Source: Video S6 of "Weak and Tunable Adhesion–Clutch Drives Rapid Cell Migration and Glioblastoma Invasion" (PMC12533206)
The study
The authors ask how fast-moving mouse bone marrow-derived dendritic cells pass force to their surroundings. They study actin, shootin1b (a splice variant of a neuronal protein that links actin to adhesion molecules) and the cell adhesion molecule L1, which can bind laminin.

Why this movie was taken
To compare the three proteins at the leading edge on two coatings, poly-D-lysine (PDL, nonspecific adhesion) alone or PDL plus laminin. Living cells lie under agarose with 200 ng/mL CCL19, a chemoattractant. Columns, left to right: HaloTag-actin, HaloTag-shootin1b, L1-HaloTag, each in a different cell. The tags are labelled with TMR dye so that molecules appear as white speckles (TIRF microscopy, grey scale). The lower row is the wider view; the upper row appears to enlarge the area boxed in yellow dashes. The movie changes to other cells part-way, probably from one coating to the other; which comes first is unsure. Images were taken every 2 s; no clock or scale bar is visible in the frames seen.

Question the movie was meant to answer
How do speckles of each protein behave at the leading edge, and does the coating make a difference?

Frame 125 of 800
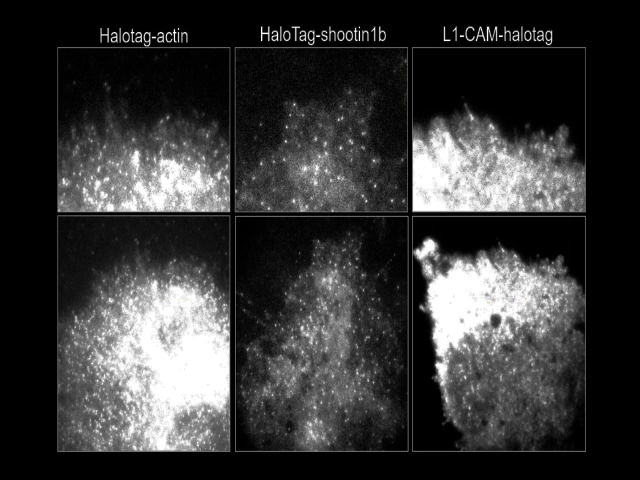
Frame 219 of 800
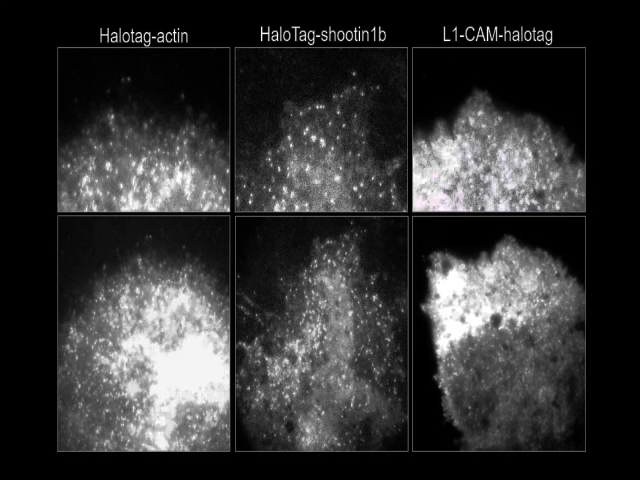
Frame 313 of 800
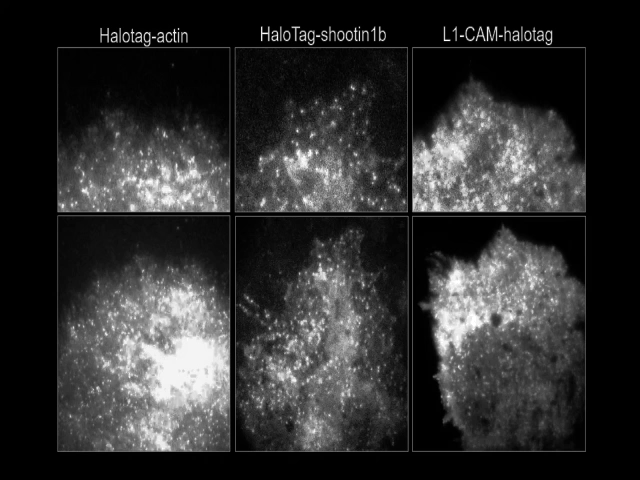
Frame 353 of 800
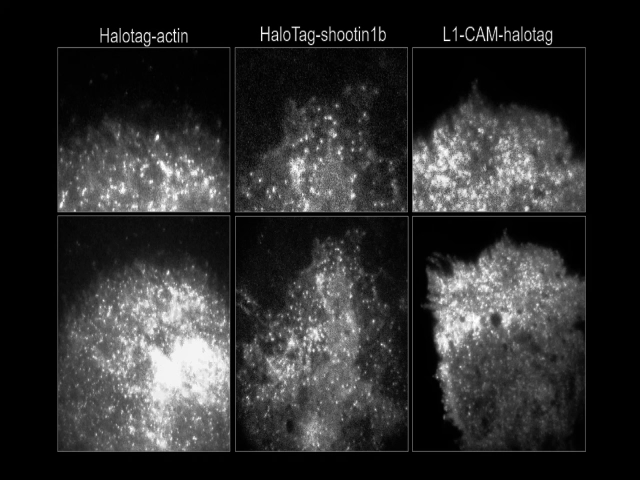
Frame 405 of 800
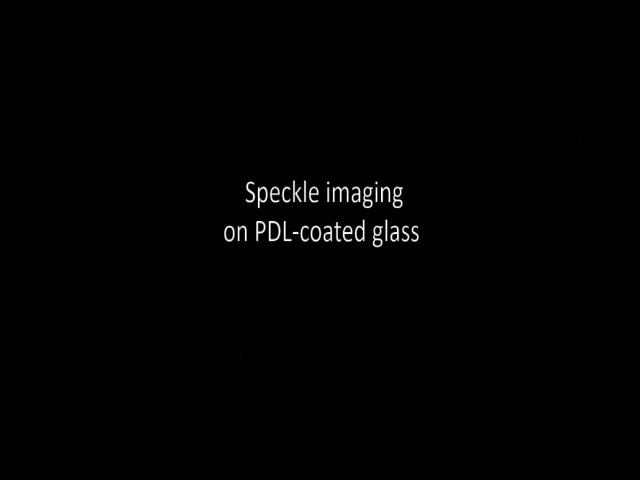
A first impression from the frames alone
Speed order on laminin looks reversed for a simple slipping clutch. By eye, actin speckles move least on laminin, while shootin1b and most trackable L1 puncta visibly move rearward. A clutch passively dragged by actin should move no faster than the actin, with L1 slowest. The change between coatings is also uneven: actin speeds up several-fold on PDL, shootin1b about twofold, and L1 little and uncertainly. Inference: the laminin actin cell may be unusually slow, the long-lived actin speckles may sample a slower and deeper network, or L1 may be carried partly by membrane flow or turnover rather than by shootin1b. The three proteins are in different cells, so this is a warning about interpretation as much as a possible mechanism.

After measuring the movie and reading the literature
Actin slowest on laminin, but different cells compared
In the single example cell shown for each protein on laminin, actin spots drift backward about three times more slowly than shootin1b or L1 spots, but the paper's pooled data from many cells show equal speeds, so the odd order probably reflects which cells were shown.

The decisive test, two proteins tagged in one cell, cannot be run on this movie. What follows compares one cell per protein.

In a slipping clutch, actin flows backward and drags shootin1b, which drags L1. Each partner should move no faster than the one pulling it. The first reader saw the opposite order on laminin.

The order is there in 1 of 1 three-cell set. With duplicate frames removed, speckles within 7 um of the edge move at about 1.1 um/min for actin, 3.1 for shootin1b and 3.5 for L1. Actin is slowest throughout, and image correlation agrees. The tracker recovers imposed motion, though shuffled laminin images did not give zero medians and the whole-view actin drift is no larger than its shuffled value. On PDL the gap narrows: 4.7, 6.3 and 5.7. The by-eye view of that change was distorted, because the enlarged views differ in magnification. My absolute scale is approximate, and the laminin actin panel was not calibrated reliably.

Part of the slowness is where actin was sampled. Its flow falls to almost nothing more than 12 um behind the edge, and a fifth of front tracks are near-static. At equal distance, actin is still about three times slower. Speckle lifetime explains little.

What the order means is inference. The paper pools 12, 8 and 7 cells on laminin and reports 1.7, 1.8 and 1.8 um/min, with no significant difference. Single speckles vary about tenfold in that plot. The simplest account, about 60%, is that the example cells differ in flow speed. The montage in Figure 2A also traces an actin speckle at least as steep as those of the other proteins. The reader's warning is supported; a reversed clutch is not.

Against this account, 2 of 2 wild-type actin cells on laminin that I measured are slow. In Video 7, front actin moves about 0.25 px/image, against about 1.0 in the one shootin1b knockout cell beside it, in line with the direction of Figure 3G. So actin may not be the odd cell; shootin1b and L1 may be. The published equality also compares separate cells with traced speckles. In growth cones, the receptor DCC moved more slowly than actin, the ordinary order.

Two tags in one cell, with static speckles counted and an inert membrane protein as control, would settle it. Until then, Video 6 alone cannot show whether the three proteins move together or apart.

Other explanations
1. Actin speckles sample a slow, deeper or static network. FOR: actin falls from 1.3 um/min at 0-4 um to 0.36 at 7-12 and 0.01 at 12-20 um; 22% near-static at the front; Video 7 WT actin also slows away from the edge. AGAINST: the gap stays about threefold at equal distance from the edge. Contributes; about 20% as the main cause.
2. Long-lived actin speckles are the slow ones. AGAINST: 0.55, 0.50, 0.41 um/min for tracks of 5-7, 8-12 and over 12 images: a weak trend in the proposed direction, far too small. Under 3%.
3. L1 carried by membrane flow or turnover. FOR: L1 outruns actin in the shown cells. AGAINST: shootin1b, not a membrane protein, shows nearly the same excess. No inert membrane control. Cannot tell; about 5%.
4. Tagged shootin1b or L1 alters flow. AGAINST for shootin1b: its loss speeds actin, so extra linker should slow it. Untested; about 5%.
5. Display scale, playback or calibration fault. FOR: unequal enlargement; the laminin actin panel could not be calibrated reliably; the true image interval cannot be checked. AGAINST: laminin panels have nearly equal magnification and image counts. About 7%.

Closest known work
Nearest: PMC12533206 (source, opened): same proteins, coatings and movie; pooled speeds equal within each coating. Left as new: only the measured order in three example cells, and the unequal enlargement of the display.
PMC10875621 (passages opened): DCC and actin speckles in growth cones. Actin 4.5 and DCC 3.09 um/min on polylysine, actin 2.3 and DCC 1.63 on netrin-1. Same logic (ligand slows flow); the receptor is slower than actin, the ordinary order, opposite to this movie. It also scores grip and slip.
PMC10733299 (search abstract only): single-molecule talin speckles, most bound only to actin or to the substrate; speckle populations can be mixed.
PMC12849310 (search abstract only): in detached Dictyostelium, actin and myosin flow but membrane components do not; bears on the membrane-flow rival.

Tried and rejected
Linking artefact: unlikely, from synthetic shifts and the drop in track number on shuffling; shuffled laminin medians were not zero, and shuffled actin equalled the real whole-view median. Short versus long tracks: too small an effect. Time trend or bleaching: actin stays slowest over thirds. Vertical-only motion: inward-normal actin speeds in the wide view are also low. Different enlargement: matters for PDL, not for the laminin order. Frame duplication: removed.
Not achieved: reliable landmark matching for the two actin panels and PDL shootin1b; absolute scale in Video 7, whose duplicate frames may not be fully removed (156 and, for KO, 135 images kept of 175), so only its rough ratio is used; same-cell comparison (no data). Near-glass actin in Video 7 WT has a whole-view median near zero (0.01-0.05 px/image). One script failed on a missing import and was rerun.

